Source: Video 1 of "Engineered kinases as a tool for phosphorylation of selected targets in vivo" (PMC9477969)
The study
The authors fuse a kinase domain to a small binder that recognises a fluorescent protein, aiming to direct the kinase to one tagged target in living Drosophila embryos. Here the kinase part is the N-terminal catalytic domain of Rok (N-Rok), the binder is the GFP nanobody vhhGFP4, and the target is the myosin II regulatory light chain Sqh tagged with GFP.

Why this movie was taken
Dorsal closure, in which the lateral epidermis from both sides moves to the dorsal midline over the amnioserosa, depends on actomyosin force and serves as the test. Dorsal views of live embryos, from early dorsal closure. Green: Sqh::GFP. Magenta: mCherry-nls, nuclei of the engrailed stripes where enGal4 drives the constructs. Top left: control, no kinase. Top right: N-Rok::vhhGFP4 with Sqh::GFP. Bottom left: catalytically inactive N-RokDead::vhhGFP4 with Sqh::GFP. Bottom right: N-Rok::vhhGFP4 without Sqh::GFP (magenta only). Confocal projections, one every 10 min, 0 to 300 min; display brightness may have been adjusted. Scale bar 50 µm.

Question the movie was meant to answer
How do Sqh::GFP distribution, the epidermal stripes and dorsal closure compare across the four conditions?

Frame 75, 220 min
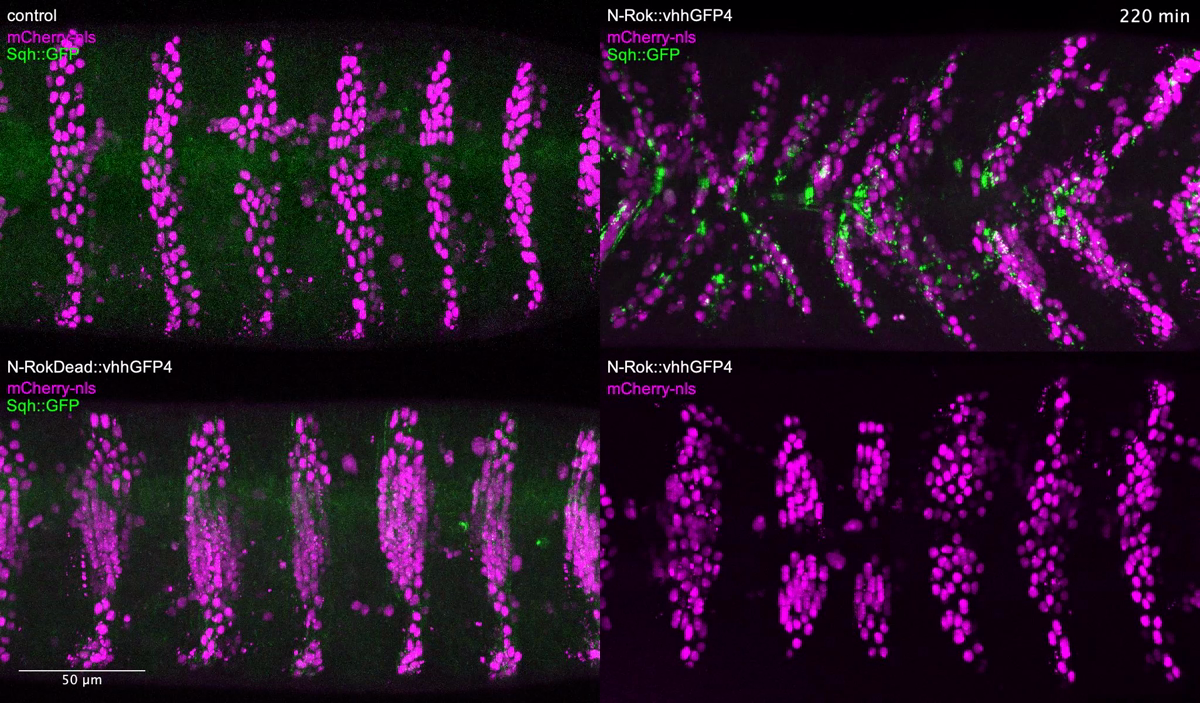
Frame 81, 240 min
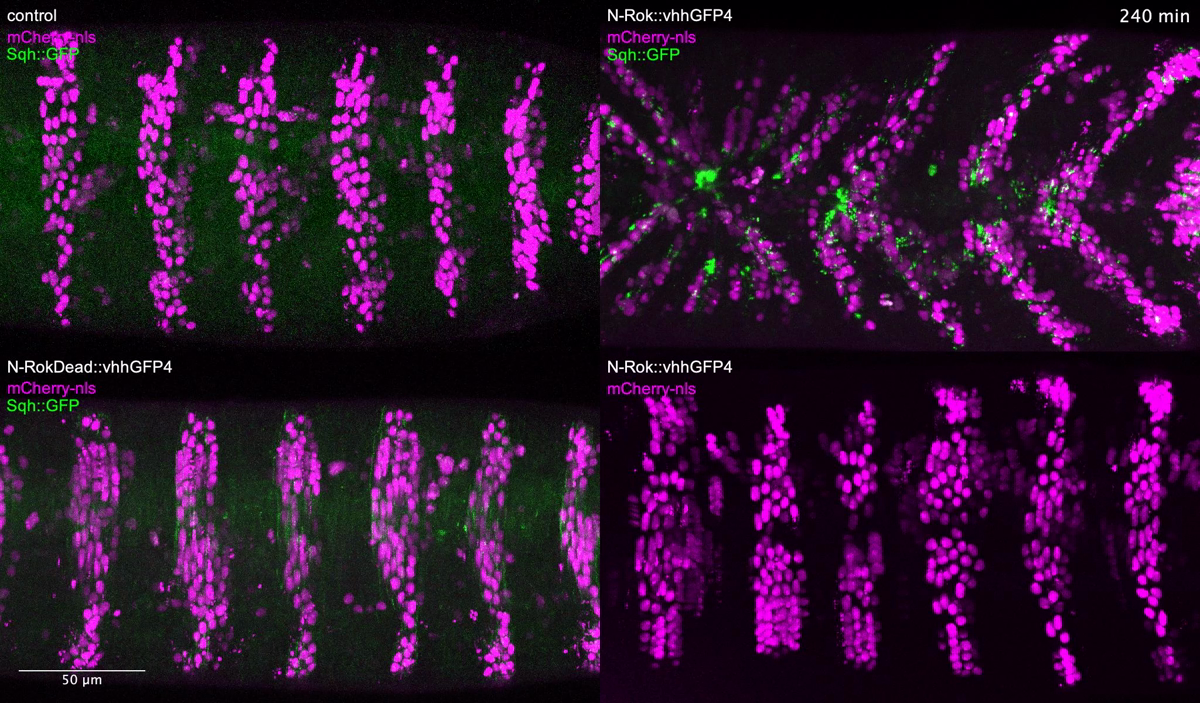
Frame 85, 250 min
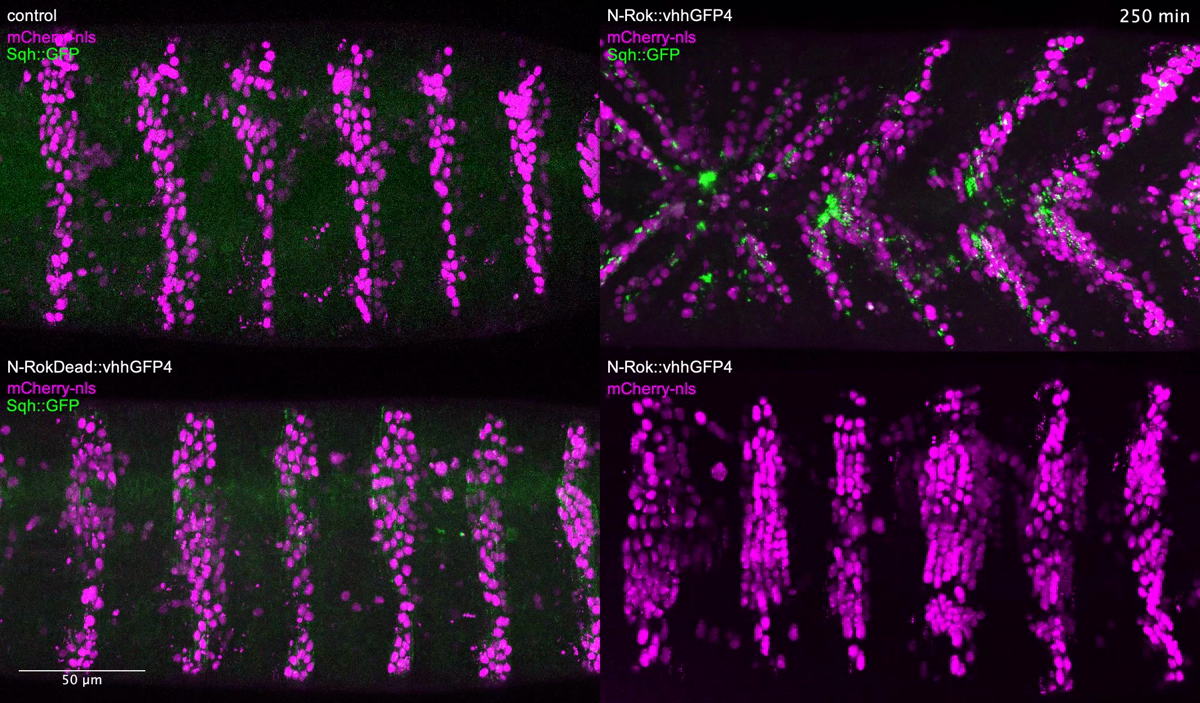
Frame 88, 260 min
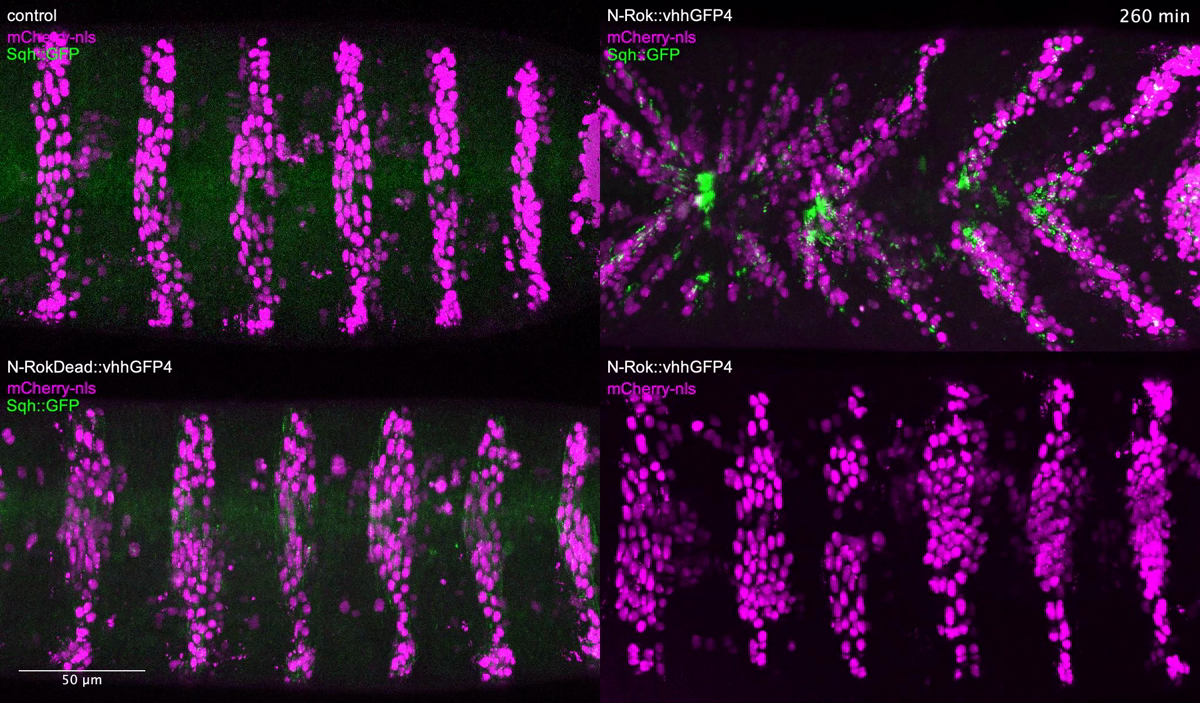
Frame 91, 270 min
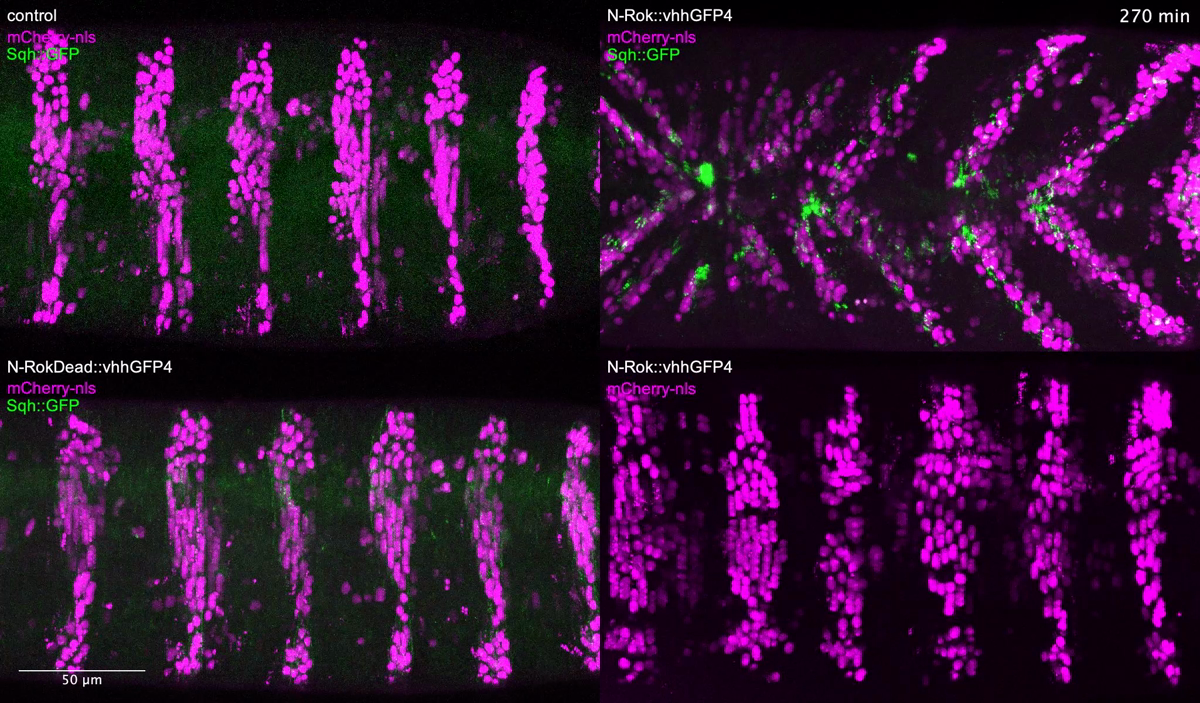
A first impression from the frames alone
Probable muscle movement begins while the untargeted-kinase embryo is still open, so 'younger start' may not explain its late closure. Seen: nuclei of the middle stripes look streaked at about 220 min, and strongly so at 240-250 min, while facing stripe halves are still separated. Control and N-RokDead show their first streaking at about 220-230 min, long after closing (about 100 min and 130-140 min). Established: muscle twitching normally starts around or after the end of dorsal closure. Inference: if streaking is a muscle-stage clock, the three embryos are of similar age late in the movie, and closure without Sqh::GFP is late relative to that clock. The earlier notes attributed the lag to a younger start. N-Rok lacking its GFP target might slow closure mildly (free kinase acting on endogenous Rok substrates), or genetic background or temperature may matter. This weakens use of this panel as a fully neutral control. One embryo; streaks could also be stretched cells under closure tension.

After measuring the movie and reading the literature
Embryo starts moving before its back closes
In the one embryo shown with the kinase but no target, the body starts to move while the two halves of its middle stripes are still apart; about 100 minutes of its apparent lateness comes from being filmed from an earlier closure stage, and whether the rest is a true delay cannot be told from one embryo.

The first reader saw nuclei drawn into streaks in the kinase-only embryo while its facing stripe halves were apart, and asked whether this embryo closes late for its age rather than having been filmed from a younger stage.

The streaks are real in this one embryo. Each is a ladder of copies of nuclei displaced around the circumference. The images are maximum projections of z-stacks, so the tissue moved during acquisition. The ghosts appear at 220 min, nearly vanish at 230 and return at 240-250, which excludes lasting stretch. Muscle as the cause is inferred; a passive roll would look the same. About 20 um still separates the middle stripe halves at onset. The hole itself is unlabelled.

Is closure late for age? The decisive tests, fast single-plane imaging and an independent age marker, cannot be run here. What can be measured conflicts. The automated gap takes 95-100 min to go from 160 px to nothing, against 90-130 min in five comparison embryos. By eye, counting only joined nuclei, the kinase-only embryo needs about 115-125 min and all five others are faster, at 50-95 min. Ghosts shorten the automated value, so I cannot claim normal speed, nor can one embryo establish slowing.

One part is clearer. This embryo reaches the 160 px width about 100 min after control and dead-kinase embryos. Figure 3a shows it displaced by about 90 min relative to Video 1 while the other rows keep movie time, and Methods set time zero just before zippering. A different filming stage therefore covers roughly 100 of its 130-170 min lag in Video 1. It does not cover everything, and it does not explain movement only about 65 min after the matched width, when most others take 160-205 min. One comparison embryo, vhhGFP4, has an unresolved texture rise at about 110 min that would narrow this contrast.

Three readings survive: an earlier filming stage plus a movement that is no age clock; real lateness from untargeted kinase, which is lethal with enGal4 whereas the dead form is harmless, although p-Sqh is not raised; or mounting and oxygen. Oxygen is known to reorder events, and stalled hypoxic embryos still twitch (PMC4670008). Movement before joining also occurs with N-Rok::dGBP1 plus Sqh::GFP at 200 min, so it is not particular to the untargeted kinase.

Verdict: observation confirmed, interpretation partly supported. The first reader was right that a younger start need not be the whole story; that the kinase slowed closure is untested. Practically, this panel of Video 1 should be shifted by about 90 min before its closure is compared with the others. Staged siblings carrying driver alone, active kinase or dead kinase, all without GFP and filmed every few seconds in one plane, would decide it.

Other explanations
1. True lateness of closure relative to body age, before or during zipping, from untargeted kinase or background (about 30%). For: slowest of 6 by eye; movement at 220 min coincides with 220-230 in control and N-RokDead; active kinase with enGal4 is lethal without GFP while the dead one is wild type; the Video 3 target-free embryo looks lens-shaped at 160 min when its control is nearly closed (by eye). Against: automated gap shows no slowing; p-Sqh is control-like without Sqh::GFP, n=13; N-Rok-HA closes without obvious delay; most siblings 'closed normally'; Video 3 panel differs in framing, scale and probably mounting.
2. Mounting or oxygen (about 10%). PMC4670008 (opened) reports that oxygen changes relative timing and inverts some landmarks, and that hypoxic embryos arrested late in midgut formation still make muscle with some twitching; dorsal closure was not among the effects in passages read. Nothing on oxygen is measured here. 
3. Temperature (under 5%): two set-ups, 25C and room temperature, but temperature scales stages uniformly according to the same paper.
4. Streaks are stretched nuclei under closure tension (under 5%): contradicted by discrete copies that vanish by the next time point.
Separate question, what the motion is: muscle twitch versus passive roll, drift or stage movement is untested; a roll is perhaps 30%. Ghost times differ between panels, which speaks against a common stage artefact.

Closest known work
PMC4670008 (opened, passages) is nearest: relative timing of embryonic events shifts with oxygen but not temperature, and hypoxic embryos stalled in mid-development still twitch. Same: movement and morphogenesis come apart. Different: no Rok, no measurement of closure against movement found. 
PMC9477969 (source, opened): untargeted toxicity and mostly normal closure; no timing.
PMC11175612 (opened, passages): movement starts in the last third of embryogenesis, 14-16 h after laying, first disorganised; no closure comparison found.
PMC1552057 (opened, passages): active DRok with en-GAL4 removes crossveins; not closure timing.
PMC3140500 (abstract opening only): live RNAi screen of closure dynamics.
Left as new: only an n=1 example of movement before stripe joining in a target-free kinase embryo.

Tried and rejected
Earlier wording that closure ran at a normal pace: withdrawn, because the like-for-like visual check contradicts the automated gap. Automated gap fails with stripes off-screen and for SqhEE (tilted); it gives control closure at 140-150 min against about 100 in green. Texture ratio and fraction are confounded by thin curved stripes. A possible plateau at 220-240 min (49, 52, 44 px) is within error. Splice screen found none. Video 4 (glued): no ghosts in 16 frames viewed, but embryos close late and the movie ends too soon. Video 6 was decoded but not examined. Figure matching was by eye.

